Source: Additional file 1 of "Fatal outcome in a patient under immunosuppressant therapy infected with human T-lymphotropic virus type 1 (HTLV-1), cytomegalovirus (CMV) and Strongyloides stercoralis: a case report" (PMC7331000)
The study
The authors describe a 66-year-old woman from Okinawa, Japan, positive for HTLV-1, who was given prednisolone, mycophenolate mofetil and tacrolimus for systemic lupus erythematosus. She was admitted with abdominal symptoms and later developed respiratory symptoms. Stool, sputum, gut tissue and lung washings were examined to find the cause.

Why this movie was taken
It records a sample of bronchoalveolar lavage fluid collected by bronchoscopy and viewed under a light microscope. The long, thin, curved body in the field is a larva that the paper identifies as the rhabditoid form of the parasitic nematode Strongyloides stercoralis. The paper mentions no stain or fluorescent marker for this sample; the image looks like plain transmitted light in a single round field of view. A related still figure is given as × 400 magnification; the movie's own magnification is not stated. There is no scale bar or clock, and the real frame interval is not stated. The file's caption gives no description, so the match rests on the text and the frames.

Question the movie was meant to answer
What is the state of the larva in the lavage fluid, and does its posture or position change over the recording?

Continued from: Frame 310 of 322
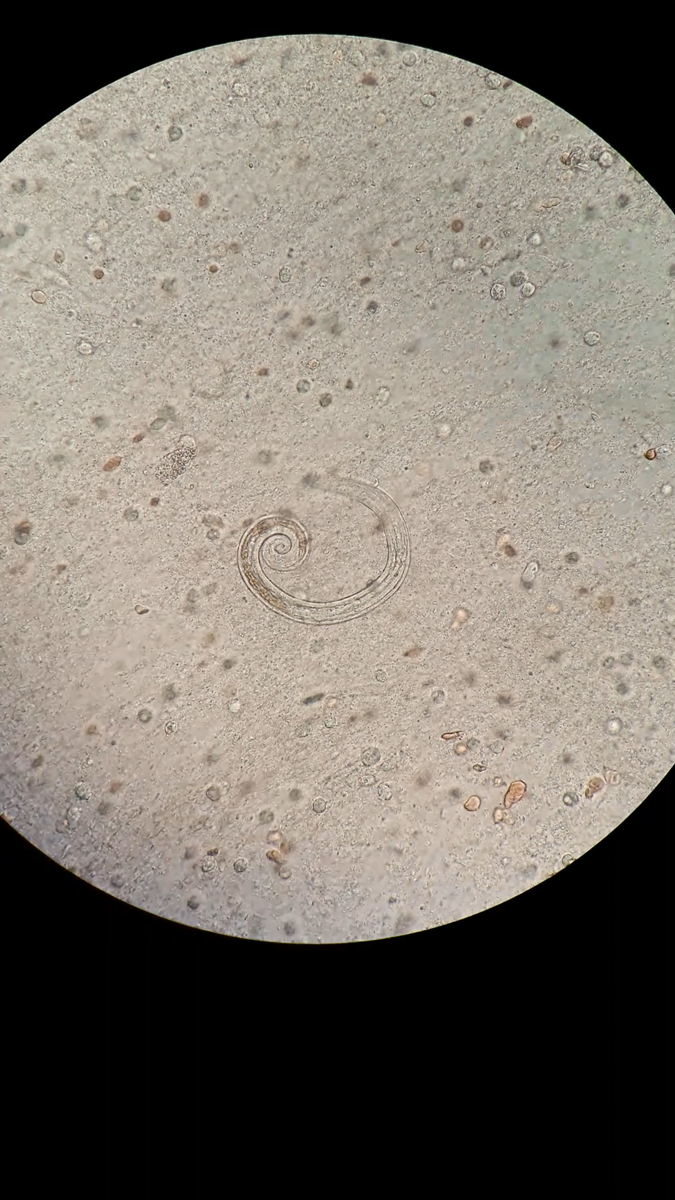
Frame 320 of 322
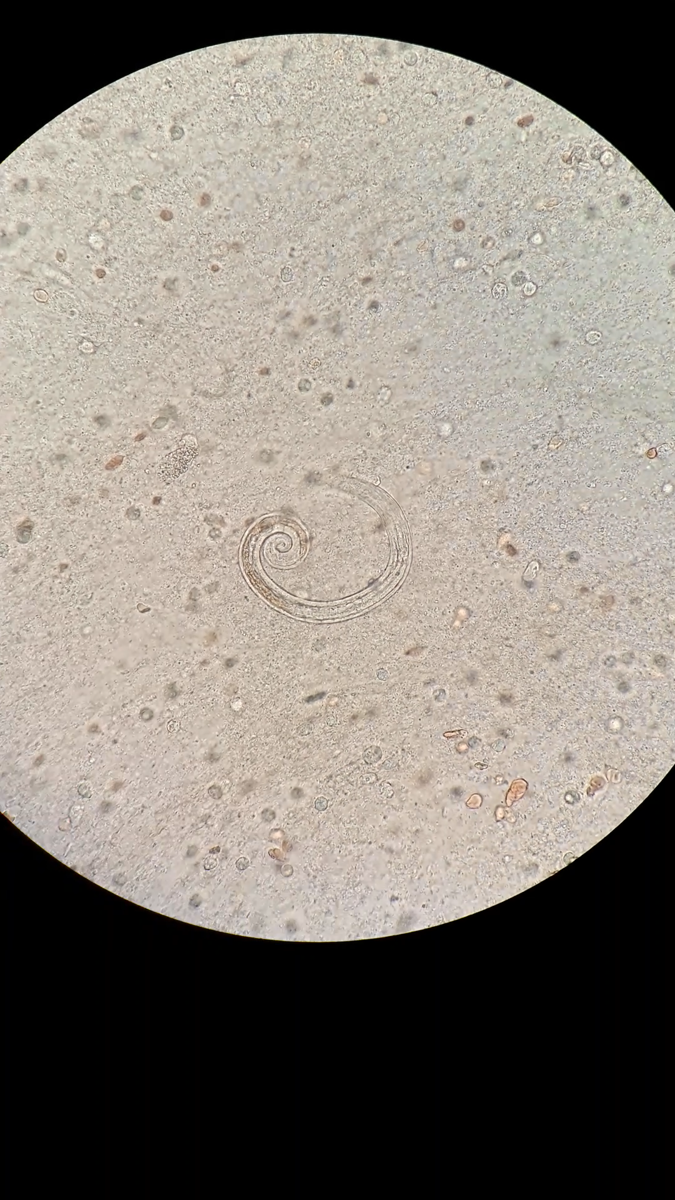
The larva is holding its partly opened ring, so the slow uncurling has either paused or become too gradual to register over these ten frames. The tail-like spiral, broad mid-body arch and faded blunt end keep their curvature, and the worm's tiny displacement is shared by the neighbouring host cells. Its body-wall muscles are probably keeping a steady balance of tone, with the spiral still wound while the front rests between adjustments. No new inward flexion, bending wave or crawling begins, and the intestinal granules do not visibly shift.

Because the larva was changing shape by itself shortly before, this stillness is probably another pause and not a sign of dying. The blunt end is again too faint to show the front of the pharynx, so this stretch adds nothing to the earlier view of a probable pharynx and end bulb. Host cells near the field edge look paler only because the shadow lifts; they keep their places and show no visible response to the larva.

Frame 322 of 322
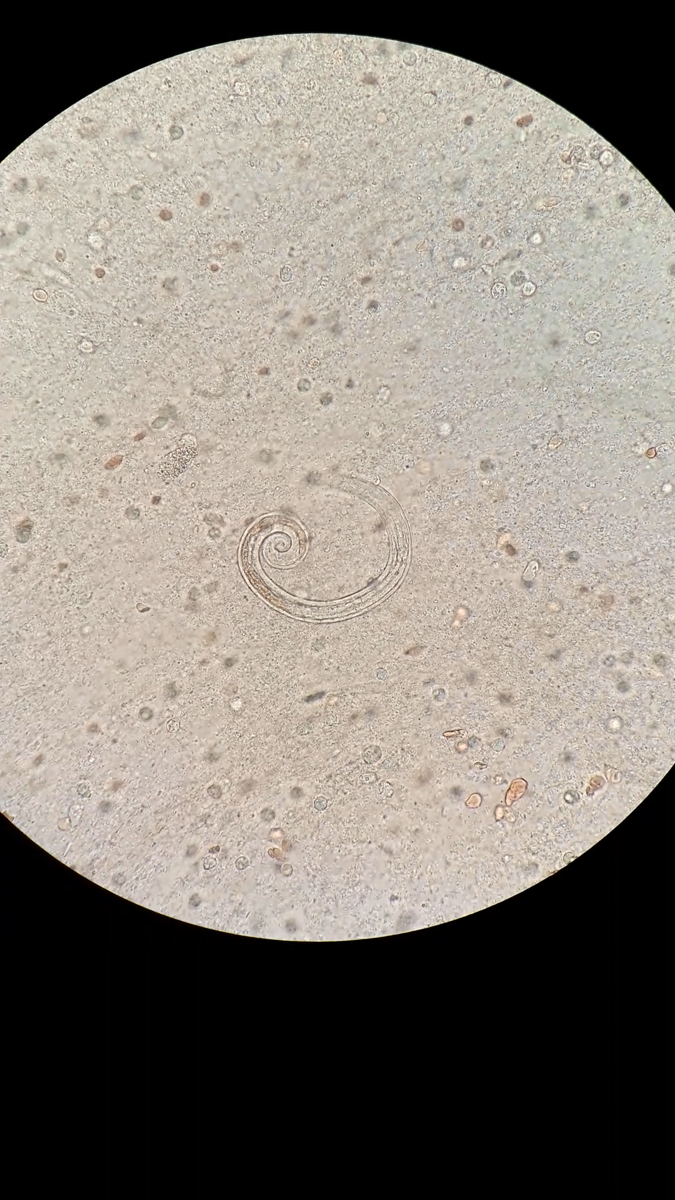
The larva ends the recording still in its pause. Over these last two frame steps its tail-like spiral, mid-body arch and faded blunt end keep their curvature, and its very slight displacement is shared by the neighbouring host cells. Its body-wall muscles are therefore either holding steady tone or resting, and the intestinal granules do not visibly shift. The host cells keep their spacing and show no response.

Taken as a whole, the movie shows a living, outwardly intact larva that changes posture but makes no net progress. It swings its front outward once and sweeps it inward twice, with a small nod of the tip, slow easing and long holds between. The rear stays curled; its coil slides back and forth by up to about two body widths but finishes close to where it began. Without a wave passing along the whole body, this bending gives little thrust. Cooling on the slide, confinement under glass or the patient's illness and treatment could each be slowing it, but the movie cannot separate these.

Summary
The larva bends as nematodes do, by contracting longitudinal muscle on one side against pressurised body fluid inside an elastic cuticle. Alternating waves would drive it forward, but none travels along this larva. It keeps a hook with a spiralled, probably tail end to frame 52, while the coil only creeps slightly away from the front. From frame 53 it swings its blunt, probably head end outward, most strongly near frame 70, straightens, and from about frame 84 sweeps it inward by frame 104. This sweep draws the coil forward by more than a body width and opens it by roughly a tenth. The tip then nods out and in by about one body width, and from frame 129 the front opens slowly to about frame 167. After a pause, a second inward sweep begins near frame 183 and closes the body into a near ring. The ring eases from about frame 205 to 310, probably through falling inner-side muscle tone and cuticle recoil, and the larva rests to frame 322. The spiral never unwinds, and host cells keep their places. The frame interval is unknown, so real speeds cannot be given.

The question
The larva is alive and outwardly intact. Its posture changes repeatedly, but it makes no net progress. The movie answers this clearly for life and posture: the front moves relative to still host cells in frames 53–70, 84–104 and 183–203, so drift or current cannot explain it. For position, the coil slides up to about two body widths back and forth but ends within a third of a body width of its start, without crawling. The answer is only partial on vigour: without a time scale or comparison larva, sluggishness, cooling, confinement and drug effects cannot be separated. The stage is also only partly answered. A probable pharyngeal end bulb lies roughly 30% of the way along the body, which fits a rhabditoid larva (about 30%) better than a filariform third-stage larva (42–52%) (PMC11784425). However, the body looks slender, about 4% as wide as long, which is nearer the autoinfective filariform stages, and the coiled tail makes the length approximate. The movie therefore does not settle the stage.

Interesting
1. The front flexes while the rear stays coiled, but the two are linked: the coil opens a little as the front first sweeps inward and is pushed away as the front opens. This could mean separate control of front and rear, or a rear that is weak or mechanically driven. The link is clear, but its cause is uncertain. Gentle touch to each end, warming to 37 °C and a less confined chamber, with curvature tracked over known time, would test this.

2. The large swings are quicker than the easing. The outward swing and both inward sweeps take roughly 10–20 frames each, while the openings that follow the inward bends last about 40 and over 100 frames, and posture favours one side. This may reflect active contraction followed by passive recoil, or sustained one-sided tone. Confidence is moderate for the pattern and low for the mechanism. Timed recordings of many larvae, before and after a muscle relaxant, would help.

3. No host cell visibly sticks to the cuticle, and overlying bodies stay behind as the larva slides past. This could reflect suppressed immunity, dilution by lavage or simply too few contacts. Lack of attachment is fairly clear in this view, but its meaning is very uncertain. Stained cell counts and adhesion assays with patient and healthy leukocytes and serum could test it.

